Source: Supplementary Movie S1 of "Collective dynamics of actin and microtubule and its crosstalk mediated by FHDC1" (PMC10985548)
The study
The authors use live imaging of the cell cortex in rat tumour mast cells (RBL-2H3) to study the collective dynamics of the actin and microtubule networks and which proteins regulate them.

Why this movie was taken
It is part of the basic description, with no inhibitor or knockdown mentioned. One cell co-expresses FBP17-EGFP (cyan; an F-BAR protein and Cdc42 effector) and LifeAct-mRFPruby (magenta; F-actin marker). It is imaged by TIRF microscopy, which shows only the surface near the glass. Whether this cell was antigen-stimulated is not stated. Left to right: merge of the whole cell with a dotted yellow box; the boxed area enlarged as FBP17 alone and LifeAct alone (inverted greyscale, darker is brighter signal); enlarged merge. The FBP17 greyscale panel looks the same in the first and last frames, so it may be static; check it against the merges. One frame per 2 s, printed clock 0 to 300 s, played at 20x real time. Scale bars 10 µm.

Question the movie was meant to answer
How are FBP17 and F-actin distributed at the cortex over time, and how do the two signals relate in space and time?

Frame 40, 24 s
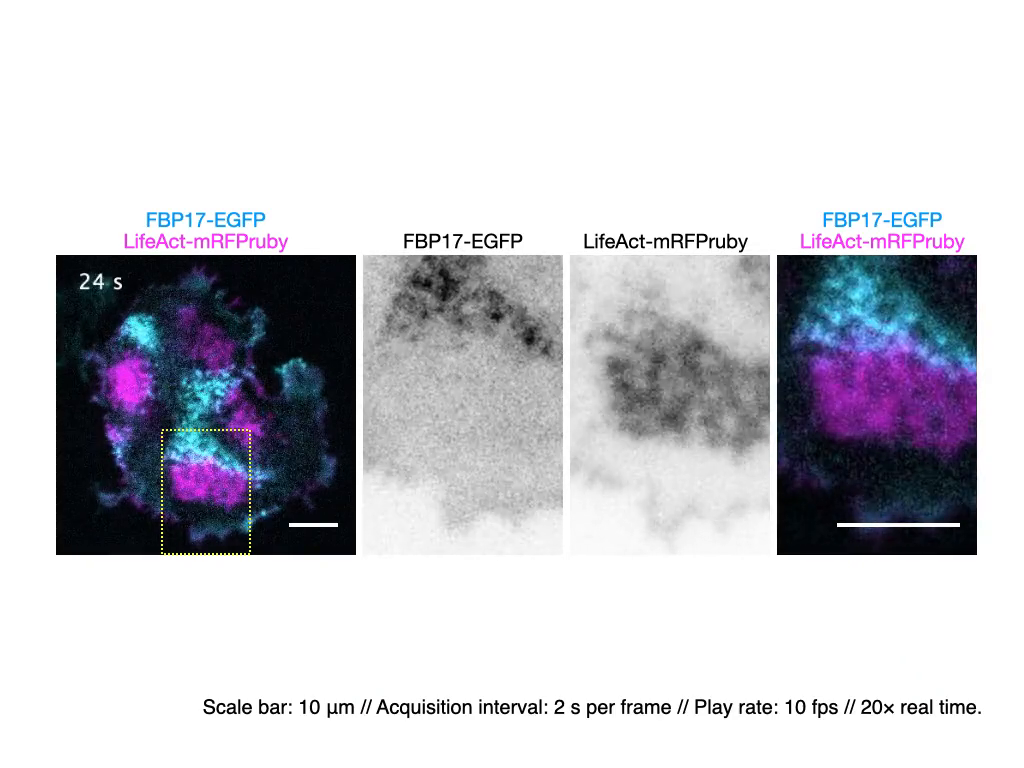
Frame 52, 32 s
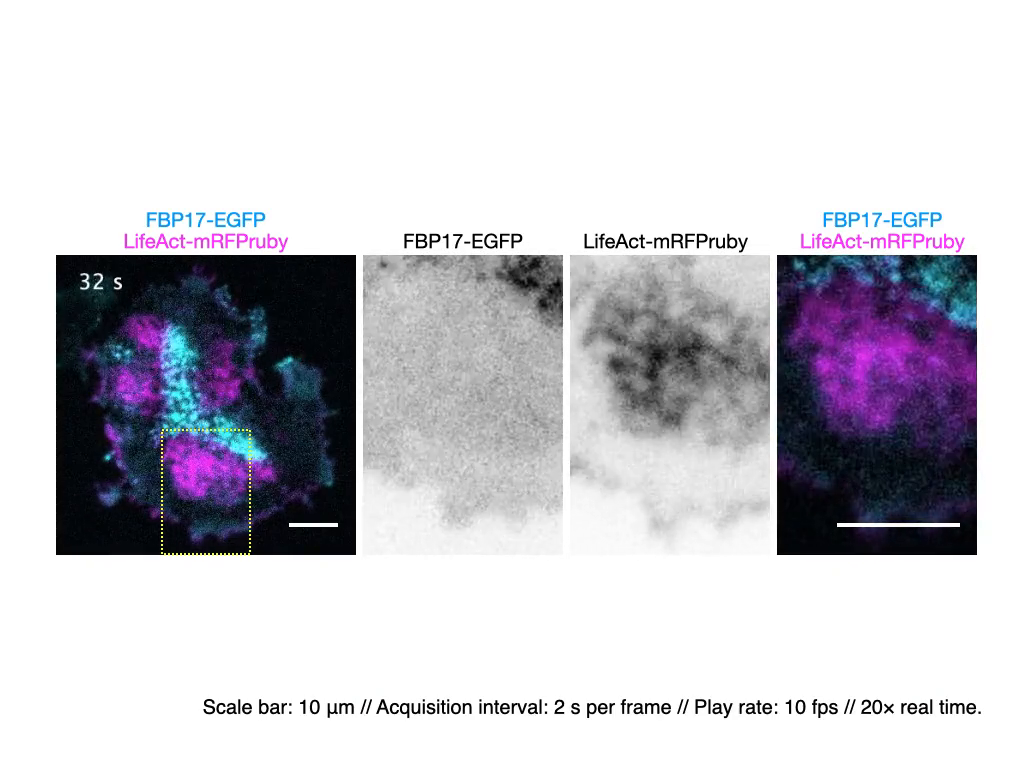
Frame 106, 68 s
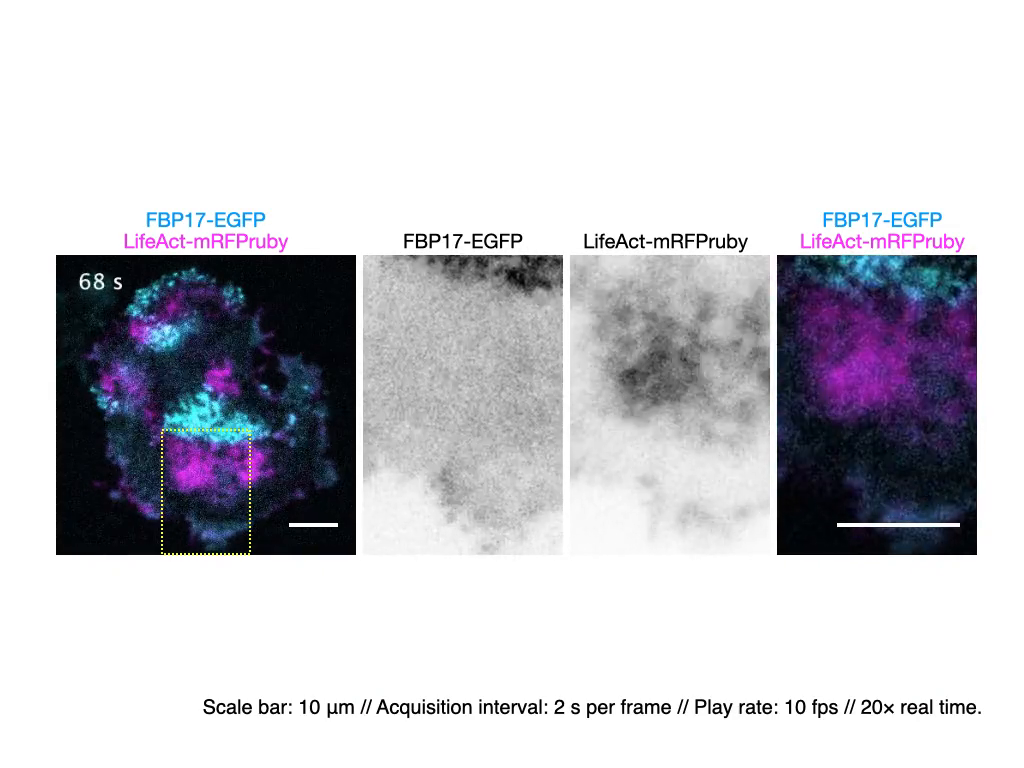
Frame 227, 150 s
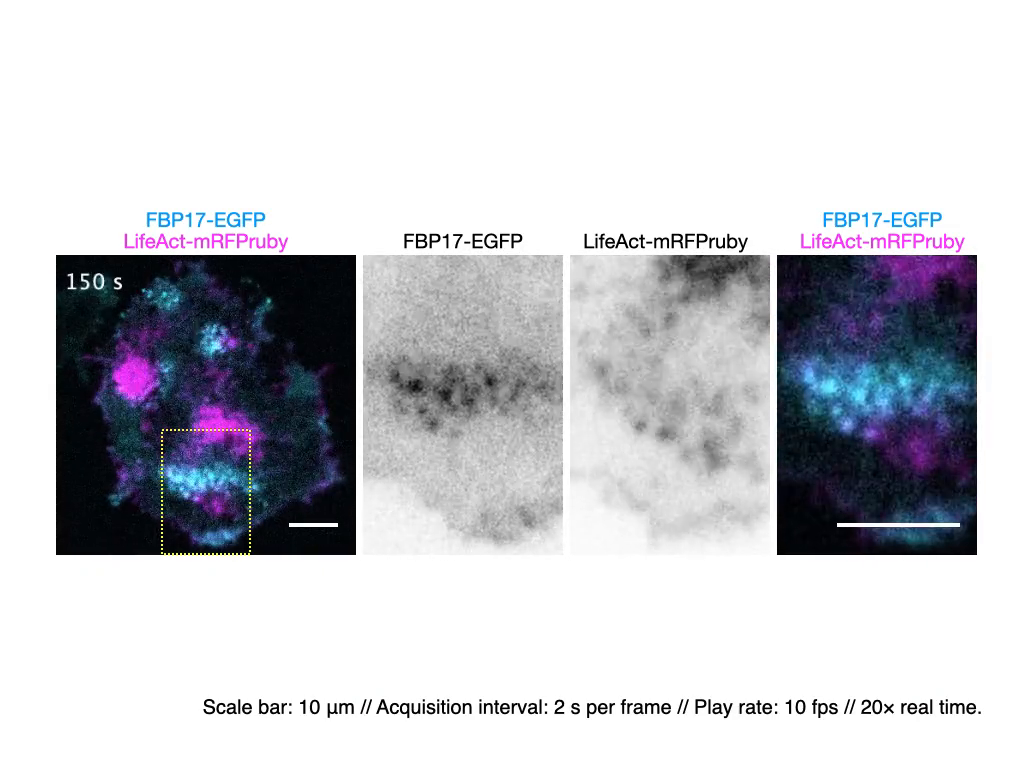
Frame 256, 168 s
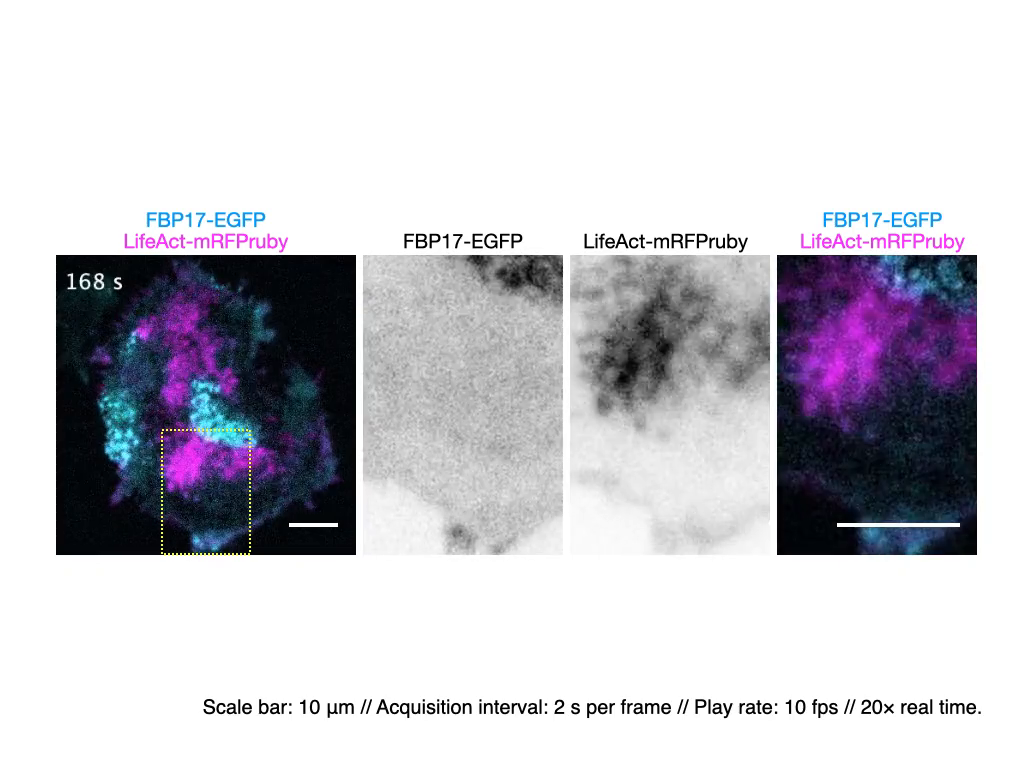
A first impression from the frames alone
Weak edge precursors cross the supposedly quiet outer strip before the slow boxed waves. Seen in frames: the kymograph shows faint FBP17, with some F-actin, running inward from near the margin and joining the start of the third boxed wave (about 72-86 s), with a fainter trace before the fifth (about 140-150 s). Supporting frames show FBP17 at the margin at 68-76 s, puncta in the outer strip at 146 s, and a spot in the marginal protrusion at 168-170 s before the sixth wave. Waves 3, 5 and 6 are also the most slanted in the kymograph, whereas waves 1, 4, 7, 8 and 9 are steeper. Inference: the outer strip is weakly excitable rather than silent, and a small signal from the margin can ignite the cortex early, giving a slow travelling front. Without such a seed the cortex may recover further and fire nearly together. This qualifies the summary's statement that boxed waves stop 5-7 µm short of the edge. Weak outer F-actin puncta also accompany wave 8, which was not slow, so the link is imperfect.

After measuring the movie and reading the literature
A few cortical waves begin near cell edge
In one mast cell, three of nine protein waves on the underside could be traced back to a faint flash about 2 µm from the cell's edge (only one of nine at the strictest cutoff), and it is untested whether the flash sets off the wave and not shown that it makes the wave slow.

Said first: the causal test, local stimulation at the margin, cannot be run on this movie, and no shuffled null or blind scoring was done. The speed tests came out null or only weakly favourable.

The first reader saw faint signal crossing a quiet outer strip before waves 3 and 5, and proposed that edge seeds make slow waves. The first half holds in part; the second is not shown.

The FBP17 panel is live and in step with the merge. Nine waves cross the boxed cortex every 28-38 s. Kymographs on three parallel lines show FBP17 near the margin before waves 3 and 5, followed by LifeAct. Traced back through space and time, 3 of 9 waves (3, 5, 9) join to a first point about 2 µm from the margin at 3-5 noise SD; 6 of 9 begin 6-10 µm inside. At 6 SD only wave 5 joins. In wave 3 a margin cluster sends an arc inward while the rest slides along the edge; in wave 5 a margin spot opens into an inward sheet. The margin advances at about these times. The inward arm lies inside the earlier footprint, but without a membrane marker a height change is not fully excluded.

Wave 6's protrusion spot is separate from its wave, which appears 6.2 µm inside, though the protrusion then touches the panel border. Edge signals also follow waves 2, 7 and 8, so about 3 of 7 noted edge signals lead inward.

Speed: by inward delay the seeded waves rank 2, 3 and 4 of 9 (p 0.08), a trend in the reader's favour. By local slowness they rank 2, 4 and 6 (p 0.27). The slowest wave, 6, has no joined seed; wave 2 is slower than seeded wave 3; seeded wave 9 is not slow. Precursor strength does not track slant (0.12, p 0.44). Source position is a simpler account: central sources (7, 8) look nearly synchronous, low sources sweep one way.

In Video3, 4 of 10 N-WASP components also start within 3 µm of the margin (rough count); Video4 speaks against, with 1 of 9 or 0 of 8. The claim is therefore kept to this cell.

The paper reports only that actin trails FBP17; Figure 1 has no margin analysis. The nearest paper, PMC5762918, clamps the edge and leaves its movement for later; PMC11378572 reports fewer Arp2/3 puncta at the rim. What is left as new is small: a weak rim that sometimes fires first, cause unknown.

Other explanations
1) Phase ordering: rim and interior fire independently and the rim sometimes leads. For: two separate foci at 74-76 s and a gap at 6 SD in waves 3 and 9; the group's model treats these waves as pseudowaves with little diffusion. Against: wave 5 stays joined at every threshold. Likelihood 0.4.
2) Edge movement or TIRF artefact: membrane approaching the glass looks like a flash. For: the margin advances by about 10-40 px around 66-84 s and 134-160 s, at about the time of the flashes, and a bright rim then persists; there is no membrane marker to exclude a height change. Against: the inward arms lie inside the earlier footprint, are punctate, and LifeAct follows. Likelihood 0.15 for the inward part, about 0.5 for the persistent rim.
3) Source geometry sets the slant: a central source gives a flat arrival map along the line, a source to one side a steep sweep. For: waves 7 and 8 start centrally with inward components 0.50 and 0.40; wave 6 starts low, 6 µm inside, and is slowest unseeded. Against: not tested formally; full local slowness still ranges 0.86-1.55. Likelihood 0.6.
4) Seed makes slow front. For: waves 3 and 5 are both in the top three slants (chance 3/36), and seeded waves rank 2, 3 and 4 of 9 by inward delay (exact one-sided p 7/84 = 0.08, hand count). Against: by local slowness they rank 2, 4 and 6 (23/84 = 0.27); wave 6 is slowest without a joined seed, wave 2 (1.38) is slower than seeded wave 3 (1.25), wave 9 (1.02) is seeded and not slow; precursor strength against slant Spearman 0.12, p 0.44 over 45 non-independent strips, and 0.13, p 0.73 per wave. The "early firing" step: interval against slant -0.48, p 0.22, right sign but not significant. Nine waves cannot exclude a weak effect. Likelihood 0.15.

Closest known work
Nearest: PMC5762918 (opened by keyword and one long passage). Same: RBL cells, FBP17/Cdc42 waves at ~1 µm/s, as here; a localised Cdc42 pulse nucleates a patch in the model. Differs: the edge is clamped, waves are said to be seen only on the ventral side, and the effect of edge movement is left for future work. Left as new: FBP17 waves traced back to about 2 µm from the margin in 3 of 9 cycles of one cell.
PMC11378572 (opened by keyword): same cells; Arp2/3 puncta reduced at the peripheral edges (Fig. S1A), matching a weak rim; no start-site timing in the passages read.
PMC6413885 (opened by keyword): Dictyostelium waves and protrusions share excitable networks; no edge precursors in the passages read.
PMC7140849, PMC3206032 (not opened; titles and abstracts): curvature-driven basal waves and ventral F-actin waves.

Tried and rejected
Strip-averaged outer z-score with a whole-movie baseline: confounded by the persistent bright rim after ~150 s and margin movement; its null correlations are reported but carry that weakness. Replaced by local baseline and connected components. Frame duplication and a static FBP17 panel rejected as causes. LifeAct panel against merge red peaked one frame off, probably because cyan adds to red; grey panels used. Interval against slant not significant. The protrusion reaches the bottom of the panel at about 150-174 s, so margin distances then (wave 6) are uncertain. Video3 sector kymographs show inward and outward edge events but two sectors were blank. Components in Video3 and Video4 merge waves. Not run: a shuffled null for joining, blind scoring of edge flashes, local Cdc42 activation.

